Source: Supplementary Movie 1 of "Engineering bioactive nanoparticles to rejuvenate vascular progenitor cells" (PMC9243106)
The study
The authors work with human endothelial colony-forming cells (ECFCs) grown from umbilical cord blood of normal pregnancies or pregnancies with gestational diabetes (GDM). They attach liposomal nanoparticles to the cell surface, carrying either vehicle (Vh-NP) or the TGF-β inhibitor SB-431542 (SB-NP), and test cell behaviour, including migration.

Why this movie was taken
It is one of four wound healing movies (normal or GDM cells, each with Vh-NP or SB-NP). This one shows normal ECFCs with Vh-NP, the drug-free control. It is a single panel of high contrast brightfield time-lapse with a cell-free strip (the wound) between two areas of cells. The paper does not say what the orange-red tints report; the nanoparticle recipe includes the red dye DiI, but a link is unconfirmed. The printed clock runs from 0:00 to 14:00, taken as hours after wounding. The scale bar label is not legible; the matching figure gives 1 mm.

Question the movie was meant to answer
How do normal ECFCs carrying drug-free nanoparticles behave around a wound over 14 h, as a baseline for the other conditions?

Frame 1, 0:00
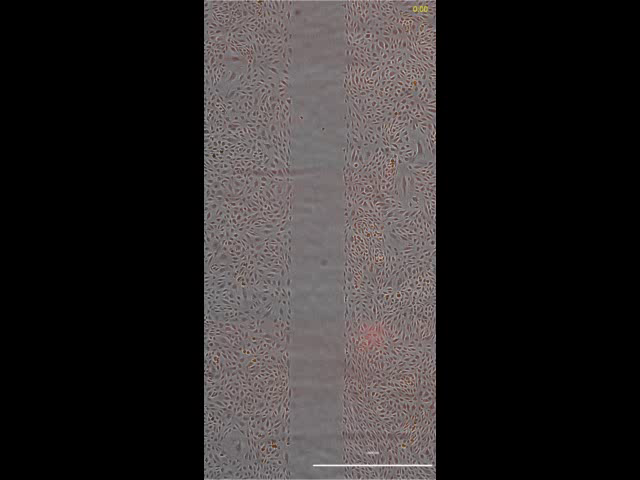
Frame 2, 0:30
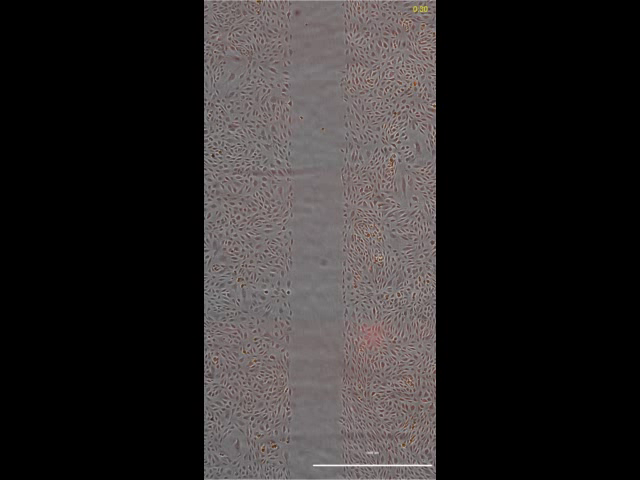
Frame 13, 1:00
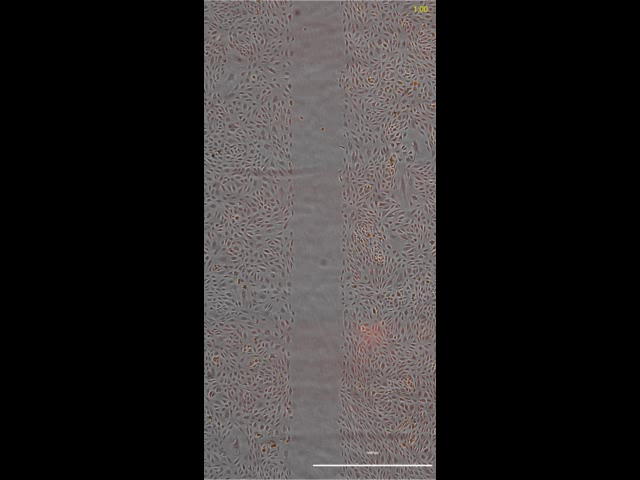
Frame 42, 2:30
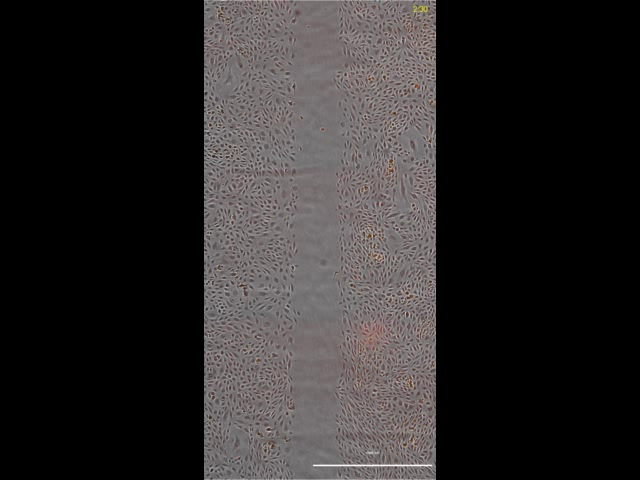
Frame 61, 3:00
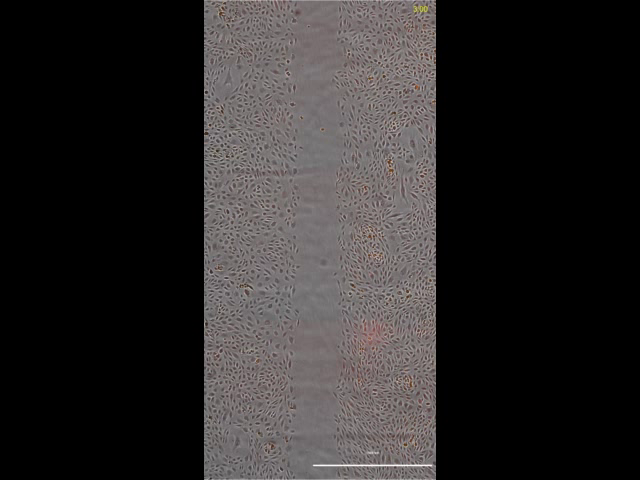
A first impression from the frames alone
A loose whorl tightens into a compact, bounded nest during wound closure. From 0:00 to about 1:30 the site is a loose patch of cells arranged in concentric curves. By about 4:00-5:00 it is a tighter oval of small, closely packed, bright-edged cells ringed by tangential neighbours, and it persists to 14:00. A wounded sheet would be expected to loosen and thin toward the gap, so local compaction is a counter-trend. Possible causes (inference): a proliferative clone, stronger mutual adhesion or sorting, or accumulation of cells at a vortex-like orientation defect. In other nematic cell layers, defects can gather or deplete cells; whether this happens in ECFCs is not shown here.

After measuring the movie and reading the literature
One patch of vessel-lining cells tightens behind gap
While a sheet of human blood-vessel progenitor cells spread to close a gap, one patch of about 40 small cells lost roughly a third of its area instead of spreading, with no sign that its cells multiplied; why it tightened is unknown.

What cannot be tested comes first. There is no junction marker, clonal label, force map, focus stack, unwounded sheet or particle-free movie, so cause and wound dependence are open. The claim rests on 1 nest.

That nest does tighten. It does not begin as one whorl: at 0 h two small tight patches lie in a dense strip and by about 7-9 h they form one oval of small rounded cells with a rim of neighbours. A contour fitted at 8.5 h and carried with measured local motion shrinks from 717 to 489 px2 over 14 h, a loss of 32%. None of 200 contours elsewhere in the right sheet had shrunk as much by 8.5 h. The method recovers both gap edges moving inward, and drift is negligible. Five close-fitting contours lose 26-36%; one that takes in the ring loses 10%.

Cells inside the moving contour do not increase (45 to 36), which favours gathering over division. But the count falls, so density rises only about 17%; a fixed oval gains about 20%, and a coarser detector shows no lasting rise. Pixels are 8.5 um, so merging, loss and contour error cannot be told apart.

Cohesion or sorting of small cells is my first guess. Compression is a real rival, because the nest stays almost still to 8.5 h while the sheet drifts toward the gap. A defect is weakly supported: ring order starts within controls and fluctuates, and the charge is unstable.

The wider picture is mixed. Of 5 patches picked by eye in this movie, this nest is at the 0.5th percentile of area change and the others at 5, 10, 16 and 30. In all 4 wound movies the most tinted patches expand less than the least tinted half, but their median shrinks in only 3, and dense patches do not on average become denser. Some of the strongest contractions fall in patches that are neither dense nor tinted, many near the field edge. A compact nest is seen in Movie 2 and irregular ones in Movie 4; none is as regular.

The paper reports closure only. The nearest study opened shows growth-driven closure with late contraction at the front, not a stationary patch behind it. My searches were shallow. I class this as a modest new case of a known kind: movement seen, mechanism untested.

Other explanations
1) Proliferating clone during the movie: ~10%; moving-contour count 45 to 36, though the detector undercounts when crowded and the fixed oval gains ~20%. A clone grown in the two days before imaging could explain why small cells were together at 0 h; untested.
2) Nematic defect gathering cells: ~10-15%; winding number scatters among -0.5, 0, 0.5 and 1 with time and contour, and ring order is within controls at 0 h. Not excluded.
3) Passive compression or shear against a slow patch: ~25%; nest dx -0.2 px to 8.5 h against a control median of -1.2 px. Cannot be separated from cohesion without force data.
4) Ordinary fluctuation picked post hoc: ~15%; 0 of 200 right-sheet controls matched it, but 0.5% of 630 grid patches contracted more and only 1 of 5 eye-picked patches was so extreme.
5) Focus, contrast or codec only: ~10%; contrast rises 12.9 to ~14-15, but the area loss comes from motion.
6) Multilayering or cell loss: not testable; the late count fall is compatible.
7) Nanoparticle effect: not testable, no particle-free movie; the orange tint comes in blocks and is not a trusted dye signal.
Shares overlap, since 1-4 can act together.

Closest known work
PMC13404738 (opened, passages), nearest: gap closure in mouse epicardial sheets after stencil removal, velocimetry with area growth and late local area contraction. Same: non-uniform area change in a sheet closing a gap. Differs: contraction at the front, growth driven. Left as new: 1 nearly stationary patch contracting well behind a straight edge in human ECFCs.
PMC4776176 (opened, passages): HUVEC wound closure; migrating clusters tied to leader cells at the edge. Differs: no stationary compacting nest in the passages read.
PMC10019763 (abstract only): contractile nematic myoblasts and bilayering. Differs: muscle cells, half-integer defects, no wound.
PMC10112887 (abstract only): model linking defects to extrusion. Differs: model, cell removal.
Established knowledge (not retrieved): size heterogeneity in ECFC cultures and sorting by differential adhesion are known in kind.

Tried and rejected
Coarse detector gave a noisy density with no lasting rise; a finer one on frame-averaged time points was used, and both are reported. Frame-switch detection gave 46-61 false time points; replaced by every-10th sampling. First velocimetry run returned no output; repeated on a coarser grid. Topological charge too unstable to use. Orange tint rejected as a dye readout. A general rule that dense patches become denser is rejected: their counts and areas on average stay level or counts fall. The reader's refutation test (constant counts and cell areas) is not cleanly met: counts did not rise, area per detected cell fell ~15%, close to the detector's uncertainty, while total area fell 32%.

